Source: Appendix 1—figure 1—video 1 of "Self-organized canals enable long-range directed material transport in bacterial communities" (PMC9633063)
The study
The authors grow Pseudomonas aeruginosa PA14 colonies on soft agar plates (M9DCAA medium). By eye, colonies of strains lacking flagellar motility show long valleys of low cell density, which the authors call open channels because their upper surface is free. They examine how these form and what happens in them.

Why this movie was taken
It is part of the basic microscopic description of the channels, here in the piliated strain PA14 flgK::Tn5, which has no flagellar motility but keeps type IV pilus motility. It accompanies a similar movie of a strain lacking both. Single panel, phase-contrast, greyscale, with no fluorescent marker; the texture comes from the cells. The field contains part of an open channel and the colony on either side. No treatment is mentioned. The paper calls it a real-time video; frame interval and duration are not stated and no clock is printed. Many frames in the file are repeats. Scale bar 100 µm.

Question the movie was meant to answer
Do cells move inside the channel and in the colony beside it, and if so, how?

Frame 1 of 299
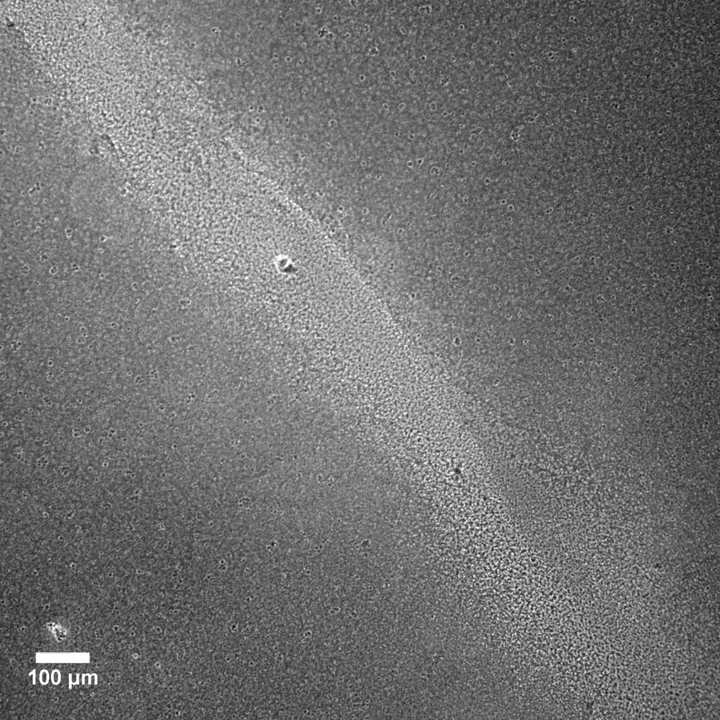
This is a living sheet of Pseudomonas aeruginosa cut by an open channel, a valley where cells are sparser and a film of fluid probably lies over them. The flgK mutant lacks a hook-associated protein needed to assemble the flagellar filament, so its cells cannot swim or swarm by flagella. They keep type IV pili, which in other work extend, grip a surface or neighbour and retract to drag the cell along, usually at about a micrometre per second or less. Cells can also be carried passively: P. aeruginosa secretes rhamnolipid surfactants, and differences in surface tension can drive liquid flow.

The movie asks which of these operates where. Slow, uncoordinated jostling would suggest pili or thermal motion, whereas fast, shared drift along the channel would point to fluid carrying cells.

At the start the channel is already formed, crossing the field diagonally as a paler, coarsely grained band roughly 200 µm wide. The grain probably comes from cells and small groups in a thinner layer, while the colony on both sides looks finer and more uniform, as expected for packed cells. One flank has a crisp border in its middle stretch; the other grades gently into the colony. A single frame cannot show whether anything is moving.

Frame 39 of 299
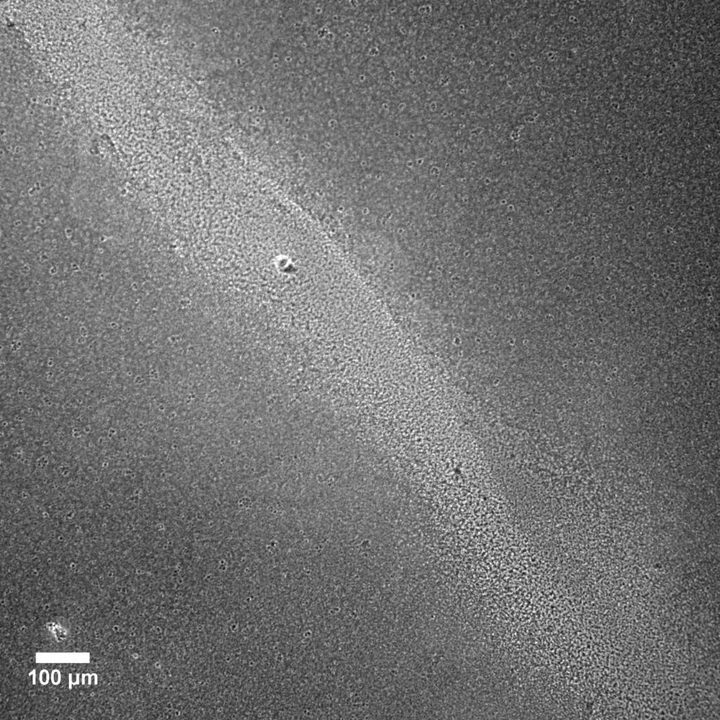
The channel is a stream. Its loose cells all drift the same way, from the stretch before the large refractile body, past that body and on toward the dark speck further along, while the packed colony beside them holds still. In the wide middle stretch the moving grains advance about 3 µm from one distinct image to the next, and a faster strand just inside the crisp border covers about 5 µm.

One shared direction rules out thermal jostling as the main cause. Pili pulling cells independently should not carry so many of them the same way, and the flanks have the same pilus genes yet stay put. Flowing liquid that carries the cells is therefore the best explanation, although the liquid itself is not visible.

Much of the coarse grain persists from image to image beneath the moving grains, so the stream probably runs over settled cells or a textured agar surface. The refractile body and the dark speck also stay fixed, probably stuck to the agar.

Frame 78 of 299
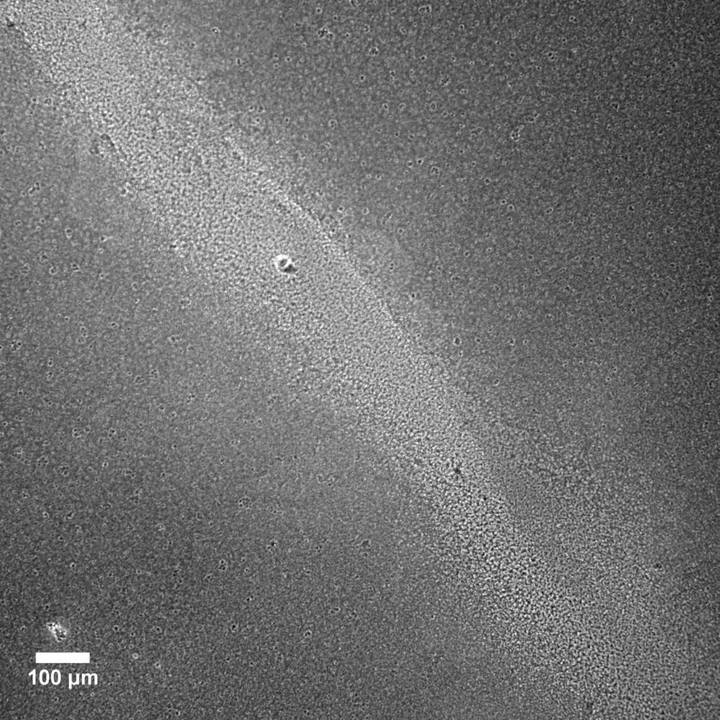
The stream keeps running in the same direction and at nearly the same speed, still about 3.5 µm per distinct image in the middle stretch, so the motion is sustained and not a brief disturbance. The band neither fills nor clears, so cells leaving any stretch are replaced from upstream: this is through-flow, not local mixing.

Speed also separates the causes. Each image is held for three frames, as in the same study's vesicle recording, which was filmed at 10 frames per second. If the same timing holds here, the middle stretch moves at roughly 30 µm/s. Twitching P. aeruginosa tracked in other work reach instantaneous speeds of only 0.01 to 3 µm/s [PMC4263163]. Cells without flagella could hardly keep up such a pace themselves, so liquid is very probably carrying them, although the timing is inferred.

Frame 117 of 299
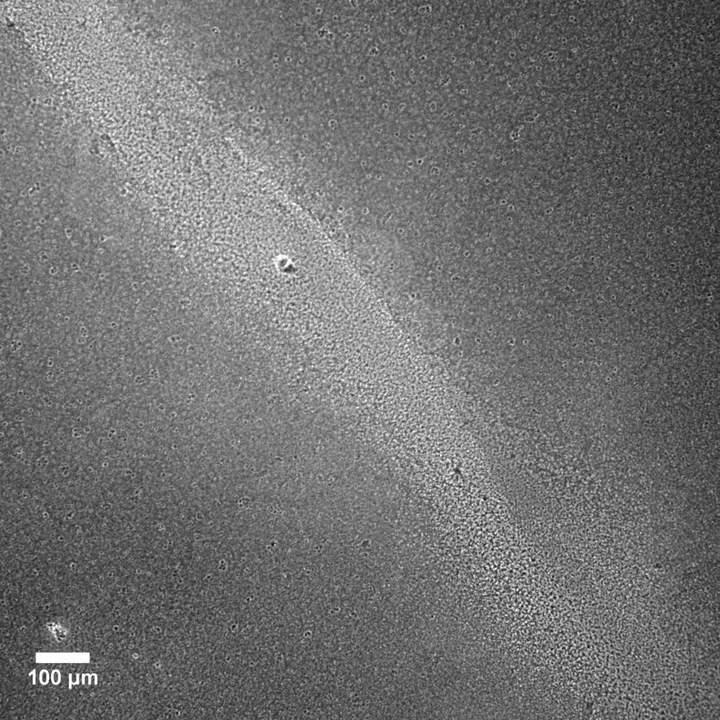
The stream slides past banks that it does not drag along. Just inside the crisp border cells travel about 5 µm per distinct image, yet packed cells a few tens of micrometres outside it do not move, so the shear there is steep. On the gradual flank the drift fades over a wider strip, from about 3 µm per image to nothing in roughly 60 µm, as expected if the moving layer thins toward that side.

The border itself is neither worn back nor built outward, so the flow is too weak, or acts too briefly here, to pull visible numbers of cells from the bank. Close contacts and secreted matrix probably hold them: Pel polysaccharide maintains cell-to-cell contacts in PA14 biofilms [PMC3029257], and PA14 flgK mutants overproduce it [PMC12288467]. Pili may add to this by gripping neighbours.

The banks are not entirely unchanged. Beside the crisp border, the faint rounded edge of a paler lobe creeps away from the channel, several micrometres in this interval, while the spots around it stay put. A thin liquid film spreading over packed cells could do this, but that is a guess.

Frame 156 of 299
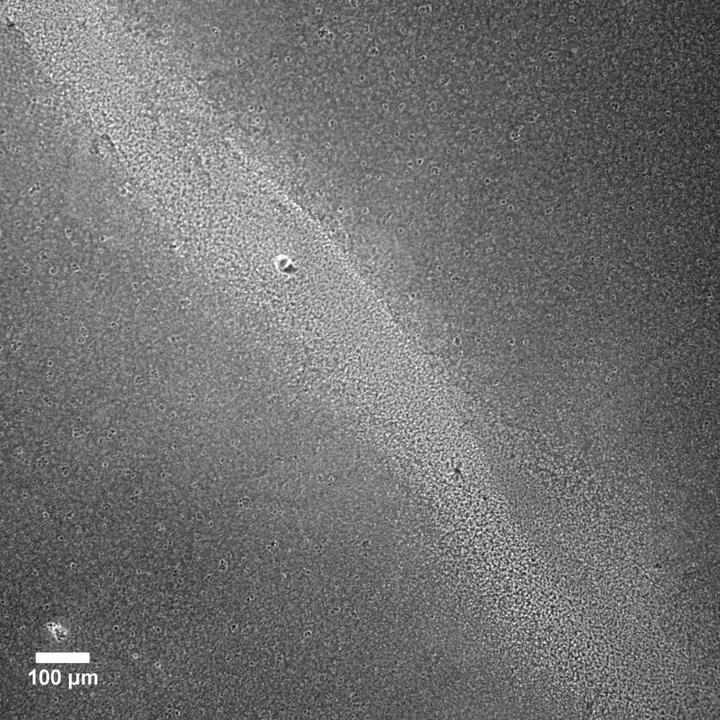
The channel is in a steady state: cells stream through it at an unchanged pace and in an unchanged direction while the colony on both sides stays fixed. The current is not uniform along its length. It runs as a narrow, fast strand before the stuck body, about 7 µm per distinct image, then slows to about 3 µm per image where the moving band spreads in the middle stretch, and quickens again to about 5 µm beyond the dark speck. A stream carrying a fairly constant volume should slow where it widens, so this pattern supports liquid flow, although depth is unknown.

Growth is unlikely to contribute. P. aeruginosa takes tens of minutes or more to divide, far longer than this interval if playback is real-time, and the channel is not filling. No cells visibly pile up against the stuck body, so those passing it are probably not adhering in large numbers, though a brief view could miss slow capture.

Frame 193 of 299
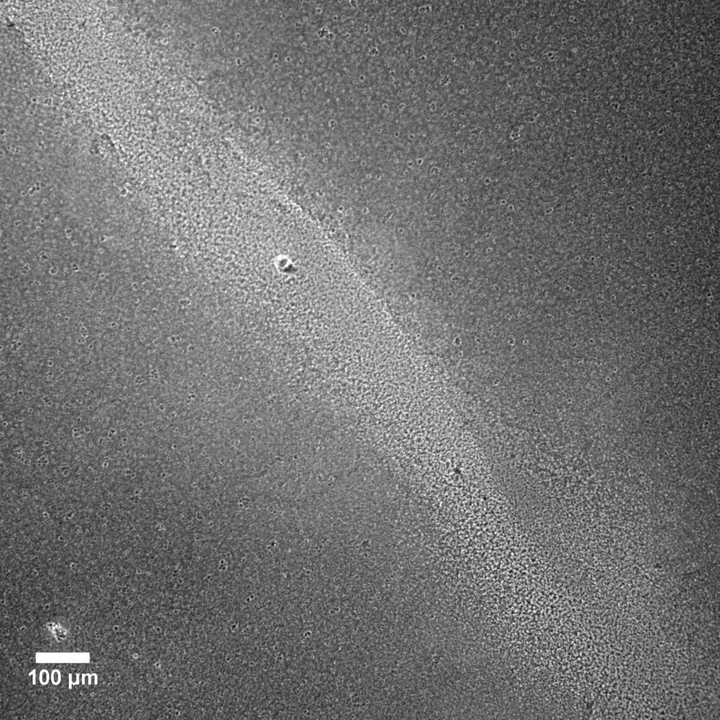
The stream goes on unchanged past fixed banks, at about 3 µm per distinct image in the middle stretch and faster in the strands before the stuck body and along the crisp border. A flow this steady needs a continuing drive, because a film set moving by a brief disturbance would be slowed by viscous drag on the agar.

Other work on P. aeruginosa swarms proposes two drives: a surface-tension gradient set up by rhamnolipid, and pressure from water drawn out of the agar into the colony [PMC10327653]. Either could push liquid along one direction here, and nothing in this view reports surfactant, pressure or the slope of the surface.

The paler lobe beside the crisp border has meanwhile crept a few micrometres further over the bank, without shifting the spots there. Material may be spreading sideways from the channel as well as along it, but the lobe's edge shows only that something at the bank is changing slowly.

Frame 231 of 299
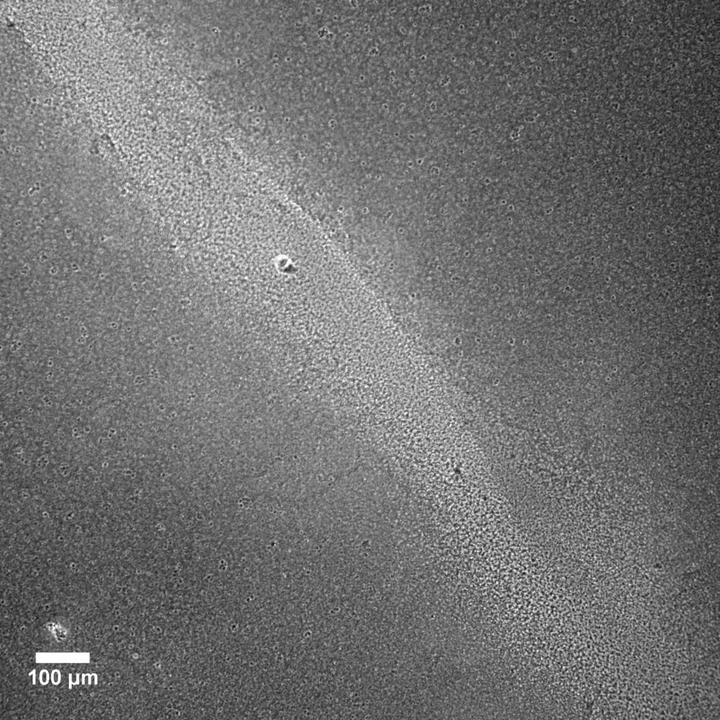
The channel cells still stream the same way between fixed banks, with no change in pace, so the same genotype continues to show two behaviours side by side. Local conditions, probably looser packing and more liquid, decide which cells are carried.

The difference is graded and not all-or-none. In the coarse-grained ground beside the channel, beyond the dark speck, cells also creep along in the direction of the main current, but only by about 0.3 to 1 µm per distinct image, several times more slowly. Cells there are probably in a thinner or more crowded film that is coupled to the stream, while the finely textured banks do not join in.

The companion strain without pili is the useful test, and its channel also streams in a consistent direction beside still ground. Pili are therefore not required for such transport. In the piliated cells here they could still add small individual movements that a shared drift would hide.

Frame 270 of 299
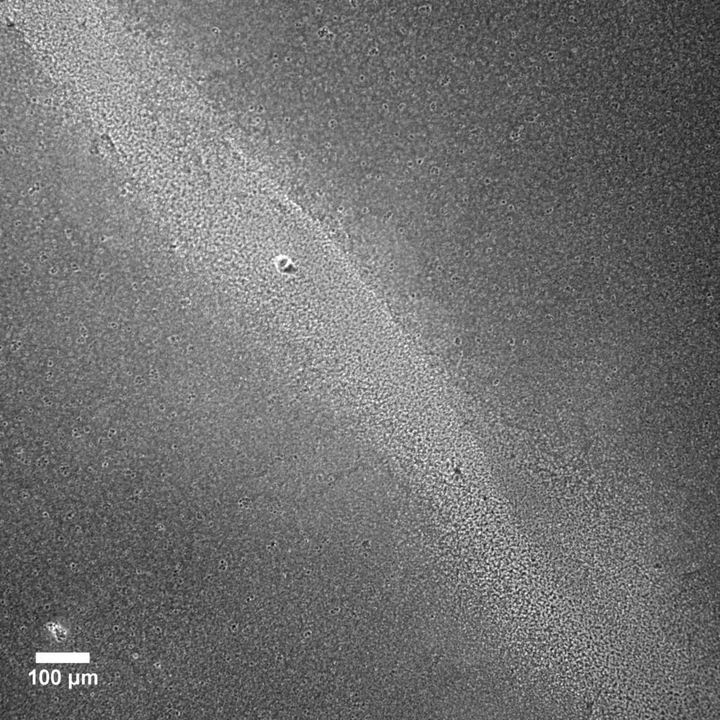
The stream and its banks stay in the same steady state: loose cells keep moving past the large stuck body and the dark speck, neither of which shifts. The crisp border is neither eroded nor extended, so the moving cells are not visibly recruiting neighbours from the packed colony.

The stretch beyond the dark speck is flowing too, and faster than the middle: its main strand advances about 5 µm per distinct image, against about 3 µm in the wide middle. Its persistent coarse grain makes it look quieter than it is, probably because a settled layer remains visible around or beneath the moving cells. Coarse grain alone is therefore not a measure of mobility.

Cells lacking flagella are thus transported along the whole visible length of the channel. Their shared direction argues for liquid carriage over pilus-driven or thermal shuffling, while what drives the liquid remains unseen.

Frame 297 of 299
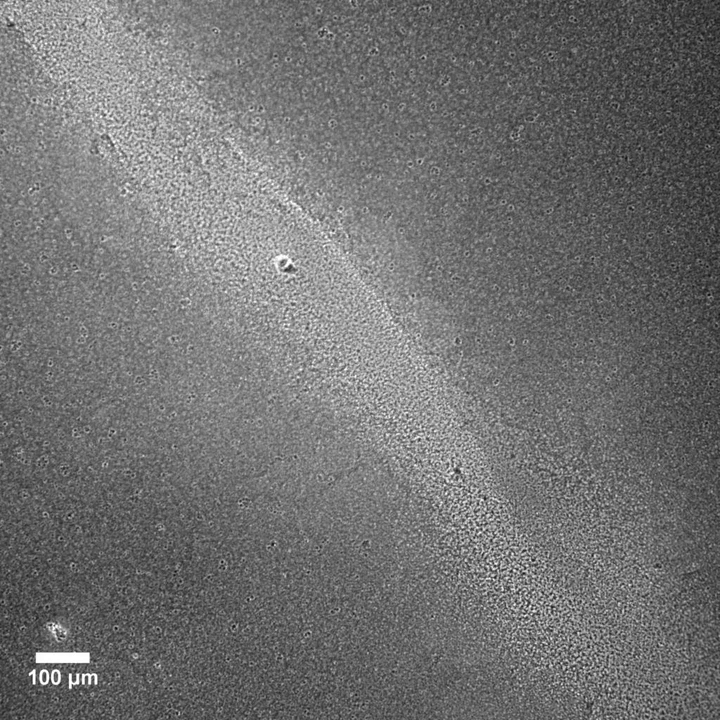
The system ends the movie as it began: cells stream along the channel in one direction, about 3 µm per distinct image in the middle and 5 µm or more in the faster strands, with no sign of slowing. The crisp border, the stuck body and the spots beside it hold their places, and the channel neither widens nor fills.

Patches of the packed colony have shifted by half a micrometre at most since the start, so the banks do not slide as a whole. Single cells are barely resolved, so slow pilus-driven movements of a few of them could go unseen. Several faint edges, including those of the paler lobes beside the crisp border, have by now crept roughly 20 to 40 µm across the banks without moving the spots they pass, probably a film or surface change and not migrating cells.

The movie therefore supports sustained, directed transport of cells without flagella. Liquid carrying them explains the shared direction and the still banks; its driving force is not shown.

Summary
This colony of P. aeruginosa without flagellar motility holds two cell populations with different mobility. Loosely packed cells stream along an open channel roughly 200 µm wide, already formed at frame 1, and packed cells form its banks. From frame 1 to frame 297 the moving grains drift one way, past the large stuck body and then the dark speck. They advance about 3 µm per distinct image in the wide middle stretch and 5 to 8 µm in narrower, faster strands, with no lasting change in pace. Much of the channel's coarse grain stays fixed, so a settled layer or textured agar probably lies under the stream. The stuck body, the speck and the crisp border hold their places, and patches of the banks shift by half a micrometre at most. The channel does not visibly widen, fill or clear, so inflow and outflow of cells are roughly balanced.

Both populations have the same pilus genes, so local conditions, probably looser packing and more liquid, free the channel cells. Liquid very probably carries them. Its drive is not visible; surface-tension gradients from rhamnolipid and pressure from water drawn out of the agar have both been proposed for swarms [PMC10327653]. Contacts and matrix probably hold the banks: Pel maintains cell-to-cell contacts in PA14 biofilms [PMC3029257], and flgK mutants overproduce it [PMC12288467].

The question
The movie answers most of this. Cells in the channel move, and they move together: a shared drift along the channel is present in every interval. Thermal shuffling cannot give one direction, and pili should not do so in the channel alone. The neighbouring packed colony does not slide, although slow pilus-driven movement of a few single cells there would go unseen. The companion strain without pili also streams directionally in its channel, so pili are not required.

Absolute speed depends on timing that is not printed. Each image is held for three frames, as in the study's 10-frames-per-second vesicle recording. If the timing is the same, the flow is about 30 µm/s in the middle and up to roughly 70 or 80 µm/s in the fastest strands, well above the 0.01 to 3 µm/s of twitching cells in other work [PMC4263163]. This view does not include the colony edge. In the companion movie of a channel tip, cells drift toward the tip, so the flow here is probably outward too.

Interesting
First, the two sides of the stream differ. A fast strand runs just inside the crisp border and the motion stops within a few tens of micrometres, whereas on the gradual side it fades over roughly 60 µm. The gradual side may be a sloping, thinning edge of the moving layer. The difference in motion is clear, its cause a guess; height profiles would test it.

Second, coarse-grained ground beside the channel, beyond the dark speck, also creeps along with the current, by about 0.3 to 1 µm per distinct image. This could be a side branch, a confluence or a shallow film dragged by the main stream. Tracer beads and wider imaging would show whether material passes between them.

Third, faint rounded edges of paler lobes beside the crisp border, and other faint lines further out, creep roughly 20 to 40 µm over the whole movie while the spots they pass stay put. They could be the rims of a thin liquid film spreading over packed cells, or a changing surface height. Their advance is well supported, their nature unknown; interference imaging of the surface would separate these.

